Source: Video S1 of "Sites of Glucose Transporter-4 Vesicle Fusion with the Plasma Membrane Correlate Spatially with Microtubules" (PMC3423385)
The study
The authors film living 3T3-L1 adipocytes (mouse fibroblasts differentiated into fat cells in culture) by total internal reflection fluorescence (TIRF) microscopy, and examine GLUT4-containing vesicles and microtubules near the cell surface around the time of insulin stimulation.

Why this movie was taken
It is part of the basic description of how the cells respond to insulin. One adipocyte expresses HA-GLUT4-eGFP, shown in greyscale. TIRF excites only a thin layer at the coverslip-attached surface, so the signal comes both from GLUT4 vesicles close to that surface and from GLUT4 inserted in the plasma membrane there. The cell was serum-starved, then given 100 nM insulin at t = 0 min; no microtubule drug is mentioned. Single panel. Frames were acquired every 10 s; the printed clock runs from -5.17 to 16.67 min, negative times being before insulin. Scale bar 15 µm.

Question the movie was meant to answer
Does the GLUT4 signal at the attached cell surface differ before and after insulin, and if so how, when and where?

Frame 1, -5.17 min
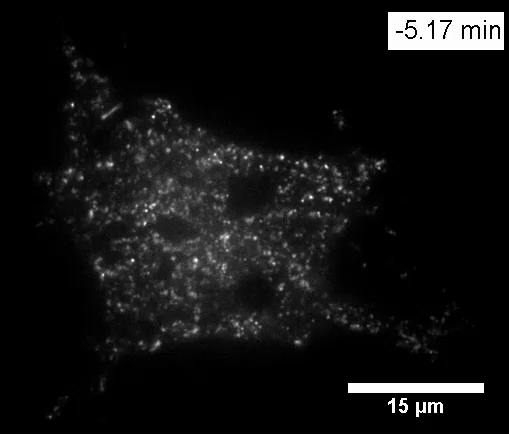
This adipocyte stores glucose on demand by moving its transporter, GLUT4, between internal vesicles and the plasma membrane. From other work, an unstimulated fat cell keeps most GLUT4 inside, through slow exocytosis and continual endocytosis, with Rab GTPases held inactive by the GAP AS160/TBC1D4. Insulin, acting through its receptor, PI3-kinase and Akt, relieves that brake, so vesicles dock and fuse through SNAREs and the inserted transporter lets glucose in. Microtubules carry vesicles over longer distances. The experiment asks whether, when and where insulin adds GLUT4 at the attached surface.

Five minutes before insulin, the starved cell appears to be in this basal, retained state. HA-GLUT4-eGFP sits mostly in hundreds of separate puncta, from the cell body out into the thin processes, with only a faint haze between them. Many vesicles or endosomes therefore already lie close to the membrane, and the limiting step may come after arrival, though some puncta could be GLUT4 clusters in the membrane itself. The haze probably mixes dispersed surface GLUT4 with out-of-focus internal pools. The rounded, vesicle-poor areas are probably where lipid droplets exclude vesicles, or where the cell arches off the glass. One short rod near an edge may be a tubular carrier; a single frame cannot show whether it moves.

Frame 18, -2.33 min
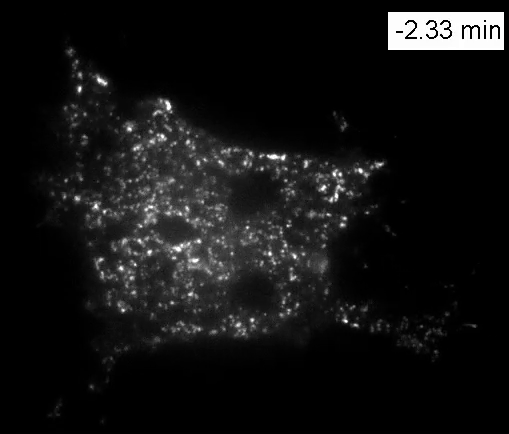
Still without insulin, the adipocyte's GLUT4 signal near the attached membrane is not at rest: it has climbed by about 30% since the start, in the dimmest parts of the cell as well as in the puncta. HA-GLUT4-eGFP remains punctate and the pattern of puncta is substantially rearranged, so retention looks dynamic, with vesicles probably arriving, pausing and leaving. The rise is uneven and smallest in the lower-right process, so it is not simply the whole image brightening. The cell body may be settling closer to the glass or the excited layer deepening, or vesicles may be accumulating slightly faster than they leave; the movie cannot separate these. Any insulin effect must be judged against this drifting baseline.

The rod noted earlier is gone by the next frame. Several tubules appear at -4.83 and -4.67 min, along the margins and, about 3 µm long and curved, at the base of the lower-right process; that one is gone by -4.50 min. Such brief shapes fit tubular carriers or endosomal tubules, probably pulled along microtubules, though 10 s sampling cannot separate transport from breakup or movement out of the TIRF layer.

Along parts of the lower margin puncta give way to faint haze, suggesting vesicle withdrawal or local membrane lifting.

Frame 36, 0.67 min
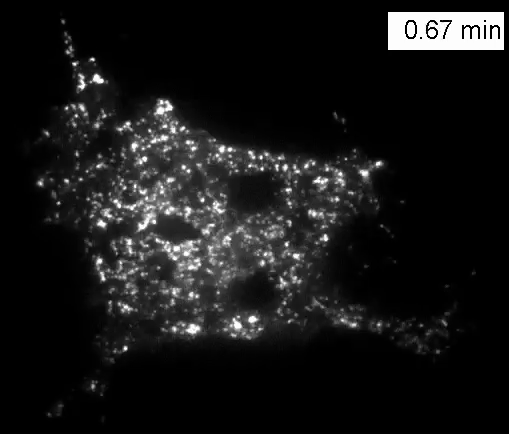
By 0.67 min after insulin, the adipocyte shows more GLUT4 signal in spots near the attached membrane, but not yet a clear rise in dispersed surface transporter. Before insulin the slow basal climb continued and then nearly stopped, leaving signal about 40% above its starting level by -0.17 min. No image exists from 0 to 0.50 min, so the step itself was not filmed. On the far side of that gap, signal over the cell body is about 17% higher; puncta are brighter and often clumped around the droplet-like gaps and along the lower margin, while the haze between them has hardly moved. The thin processes brighten proportionally more: puncta extend farther along the upper-left one, and the lower-right one, which had barely changed before insulin, gains about 60%.

In other work, insulin activates Akt within minutes, ahead of most of the surface GLUT4 gain. One reading is therefore that vesicles are being drawn closer or tethered ahead of most fusion, probably as Rab activity rises. Sharper focus adds to the brightness of the spots but should not raise total signal. A change in TIRF depth or attachment while insulin was added could, so a sustained rise in haze would better support insertion.

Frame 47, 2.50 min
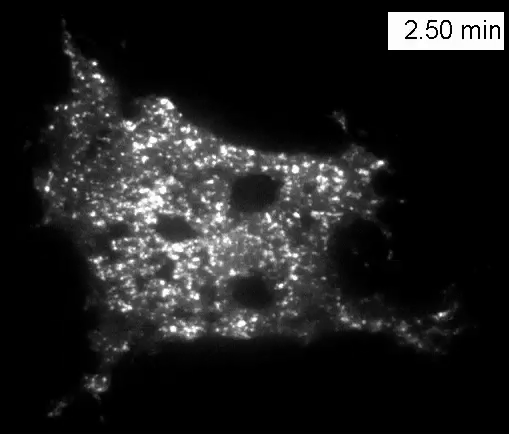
The adipocyte now appears to be inserting GLUT4 into its plasma membrane: the haze between puncta is already rising by 1.50 min, while puncta are sharp, and by 2.50 min it has nearly doubled. Signal over the body is now about 60% above its level just before insulin, a far steeper climb than the basal drift. The gain is proportionally strongest in the thin parts, the upper-left and lower-left margins and the lower-right process, where puncta are sparse and the cell outline fills in. Focus was lost around 1.17 and 2.17 min, but the rise is present in the sharp frames on either side, so blur alone cannot explain it, though a shift in TIRF depth could add to it. In other work, insulin mainly increases fusions that release GLUT4 into the membrane, whereas basal surface GLUT4 stays clustered at fusion sites (PMC10600063), which fits puncta first and haze next.

Puncta stay abundant and bright, so any fusion has not visibly emptied the near-surface pool. Vesicles are probably being resupplied, or many remain tethered and unfused; individual fusions cannot be resolved at this sampling.

The rounded gaps stay much darker than their surroundings, with crisper edges. If droplets merely excluded vesicles, membrane GLUT4 should fill them in, so the membrane there is probably lifted off the glass, perhaps over droplets.

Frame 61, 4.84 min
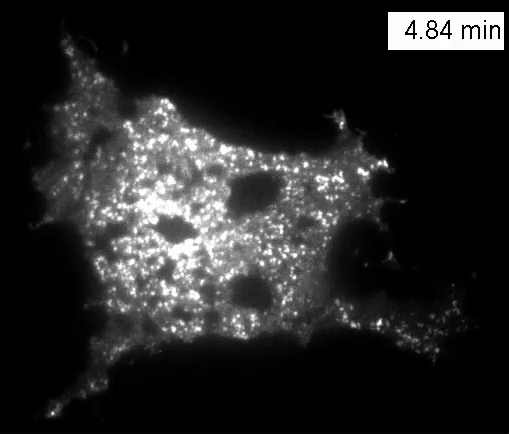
The adipocyte keeps adding GLUT4 to its plasma membrane, but the climb is already slowing: signal over the body is now about 2.1 times its level just before insulin, and most of the gain in this interval came before about 4.2 min. The haze between puncta stays high when puncta refocus after a blur near 3.67 min, so sustained insertion explains it better than defocus, though out-of-focus vesicles probably contribute in the crowded centre. Thin edge spikes and the lower-left process also stand out more continuously; with little room for vesicles, the spikes are probably outlined by transporter diffusing in the membrane.

The lower-right process takes part as well. It is dim beside the body, but its total signal is about 2.6 times its level before insulin, and haze now fills the space between its puncta, so its visible footprint has more than doubled. Local fusion, transporter diffusing in from the body or closer attachment could each contribute.

In the upper-left margin, puncta dim slightly as the haze rises, as expected if local vesicles fuse faster than they are replaced, although softer focus could do the same. The cell body stays densely punctate, so supply there probably keeps pace with fusion. The large gaps remain the darkest areas, supporting membrane lifted off the glass.

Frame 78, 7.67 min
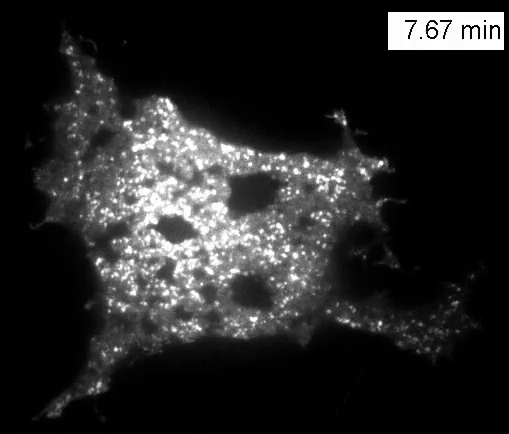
The adipocyte has reached a new, higher steady level of GLUT4 signal at its attached surface. Over the body the signal, about 2.1 times its level just before insulin, has been flat since about 5 min, and the haze between puncta gains nothing further, as expected if endocytosis now matches exocytosis. Half of the rise was complete about 2.4 min after insulin, fast for such cells: half-times of 5 to 12 min are reported (PMC7060922). Brief vesicle approach may quicken it here, because GFP counts vesicles near the membrane as well as inserted transporter. Only a few percent of the area is saturated, so clipping hides little further gain. Dense puncta persist and keep rearranging, so vesicles near the membrane are probably still being replaced, although recycling endosomes may contribute.

The thin processes are still gaining. The lower-left one rises by about 40% and fills in more continuously to its tip, and the lower-right one adds a little more haze, through local fusion, lateral diffusion or closer attachment. In the dark bay beside the right margin, a small membrane patch grows on the outer rim and another appears inside from about 7.2 min, perhaps as membrane touches the glass.

Puncta in the upper-left margin sharpened again by 5.34 min, so their earlier dimming was probably largely focus, weakening the case for local depletion.

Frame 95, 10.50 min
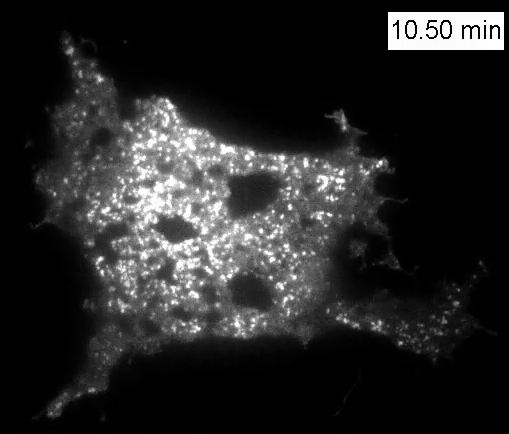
The adipocyte is holding its higher level of surface GLUT4 while the balance between vesicles and membrane shifts slightly. Haze across the body stays as high as before, total signal slips by about 5%, and the crowded centre thins gradually, so more smooth membrane signal shows between puncta, notably between the large gaps. The lower-left process likewise loses many distinct puncta along its shaft yet remains filled. Continued fusion slightly ahead of vesicle resupply would do this, with endocytosis balancing insertion; bleaching and softer focus could also dim puncta, so depletion is not established.

The lower-right process completes a slow climb: its haze and visible footprint edge up to about three times the footprint seen before insulin, and a thin spike at its tip becomes visible. Its gain began with the body's but took longer to level off, as expected if transporter must diffuse in from the body or if the process keeps spreading onto the glass.

The small patch inside the right-hand bay, already present at the last note, enlarges and sends out a short strand, probably as more membrane touches down on the glass. The large gaps stay dark.

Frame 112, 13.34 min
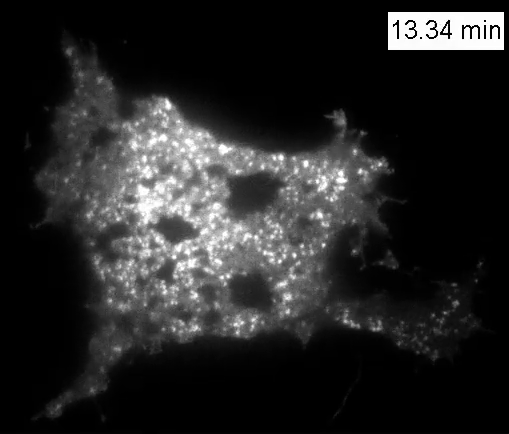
The adipocyte is holding its insulin-raised level of surface GLUT4, with no further rise in haze over the body, so exocytosis and endocytosis are probably near balance. Puncta keep rearranging but stay dense, and they are sharp again at 12.84 min before softening at 13.34 min. The near-surface vesicle pool is therefore not running out, and the final loss of puncta in the upper-left margin is probably mostly focus.

Just above the lower large gap, a patch only a few micrometres wide becomes smoother, with roughly half the puncta it held earlier. It stays well brighter than the neighbouring gap, as expected of attached membrane carrying dispersed GLUT4 where vesicles have fused or moved away. This spot also held few puncta before insulin, so it may simply be a place vesicles visit less.

The lower-right process keeps its haze and its broad footprint, and its climb has stopped, so like the body it now appears to be at a steady level. In the right-hand bay the patch extends a strand upward that reaches the cell margin by about 12.5 min, and the patch itself thins from about 13.2 min. Membrane contact there is being rearranged, by adhesion or ruffling, rather than simply withdrawn.

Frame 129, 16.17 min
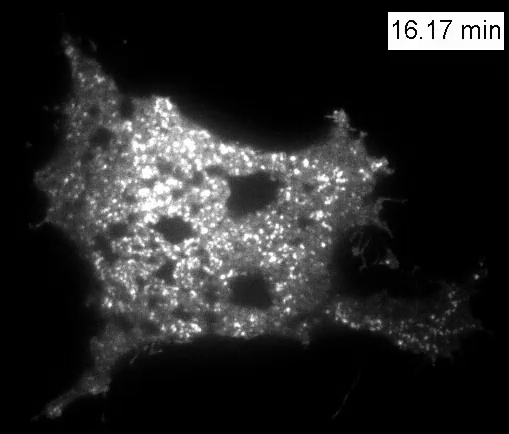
The adipocyte holds its insulin-raised surface GLUT4 through 16 min, with haze still well above the pre-insulin level and no further climb over the body. Puncta remain dense and rearranged, so insertion and endocytosis are probably near balance while vesicles keep being replaced. The upper-left margin regains sharp puncta, supporting focus as the main cause of their loss at 13.34 min.

Not every part holds. The lower-left process loses roughly a fifth of its signal from about 13 min, and its shaft looks narrower. Body signal is steady meanwhile, so general bleaching or weaker insulin action is unlikely; the process is probably narrowing or lifting off the glass, though local retrieval is possible. The lower-right process is unchanged.

The smooth patch above the lower large gap remains, with few puncta, and the strip between that gap and the right-hand bay carries slightly fewer puncta but stays hazy. Local fusion or vesicle departure would leave dispersed GLUT4 behind like this.

Signal in the bay is now a looped network of thin strands, which took shape from about 13.7 min. The cell margin bordering the bay does not move back, so these are unlikely to be tethers left by a retracting edge; they are more likely ridges or folds of membrane touching the glass. The large gaps stay dark.

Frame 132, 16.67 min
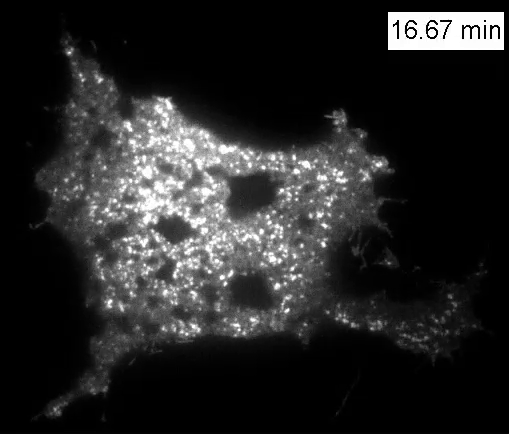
The adipocyte ends the movie still holding its insulin-raised surface GLUT4, with no net change over these last 30 s. The haze between puncta stays high when focus sharpens again at 16.67 min, and dense puncta are present across the body. The near-surface vesicle pool has therefore not run out, and insertion is probably still balanced by endocytosis. The smooth patch above the lower large gap is less distinct as some puncta return, and the large gaps stay dark. The lower-right process keeps its haze, and the lower-left one stays below its peak.

Over the whole movie, the attached surface changes from separate puncta over faint haze to puncta over a raised, widespread haze. Signal drifts up by about 40% before insulin, then roughly doubles again: haze is rising by 1.5 min, half of the rise is complete by about 2.4 min, and the body levels off by about 5 min, with the thin lower processes following by 9 to 10 min. The acceleration after insulin, and the filling-in of thin regions that had little signal before, fit sustained insertion with continued vesicle supply. The movie resolves neither single fusions nor any role of microtubules, and with no unstimulated cell alongside, the basal drift is unexplained.

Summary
An adipocyte controls glucose uptake by moving GLUT4 between internal vesicles and its plasma membrane. From other work, insulin signalling through Akt relieves Rab inhibition, so vesicles dock and fuse faster than endocytosis retrieves the transporter.

Before insulin (-5.17 to -0.17 min), HA-GLUT4-eGFP lay mostly in puncta over faint haze. The puncta rearranged and short-lived tubules came and went, while signal drifted up by about 40%, for reasons the movie does not show. No image exists from 0 to 0.50 min. By 0.67 min puncta were brighter and clumped, but haze had hardly risen; tethering, or a change in TIRF depth during addition, could explain this. Haze was rising by 1.5 min and had nearly doubled by 2.5 min. Body signal reached about 2.1 times its level just before insulin by 5 min, and haze then held to 16.67 min. The thin lower processes went on gaining until 9 to 10 min, and the lower-left one later fell by about a fifth. Dense puncta persisted, so vesicle supply probably kept pace with fusion while endocytosis balanced insertion. The large gaps stayed the darkest areas, probably where membrane is lifted off the glass.

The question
Yes, the signal differs: separate puncta over faint haze (-5.17 min) become dense puncta over a raised, widespread haze (7.67, 13.34 and 16.67 min). Puncta brighten first (0.67 min); haze rises from about 1.5 min, half of the rise in body signal is complete by about 2.4 min, and the body levels off by about 5 min. The gain spans the body, left margins, edge spikes and both lower processes, and is proportionally largest in the thin regions. The gaps stay at about a third of the body signal throughout, probably mostly scattered light. The movie answers whether, when and where for this one cell, above a baseline that was itself drifting up more slowly. It answers only partly how: focus shifts and changing attachment blur the split between near-surface vesicles and inserted GLUT4, and single fusions are unresolved.

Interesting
Signal climbs by about 40% before insulin, mainly over the body and upper-left margin, then nearly stops. The cell may be settling on the glass, or vesicles may be accumulating after handling. I am sure of the rise, unsure of the cause. A membrane reference dye and a longer run with vehicle alone would separate these.

Puncta brighten before haze rises (0.67 versus 1.5 min). Insulin may promote tethering ahead of most fusion. Confidence is low, because the jump spans a gap without images. Fast TIRF with a pH-sensitive GLUT4 reporter could separate arrival from fusion, with vehicle addition as control.

The lower-right process barely brightens before insulin, then its visible footprint grows about threefold by 10 min and holds. GLUT4 may be fusing locally, diffusing in, or revealing membrane that was already attached. I am sure of the change, unsure of the route. Photobleaching the process, with a membrane dye to track its attachment, would distinguish them.

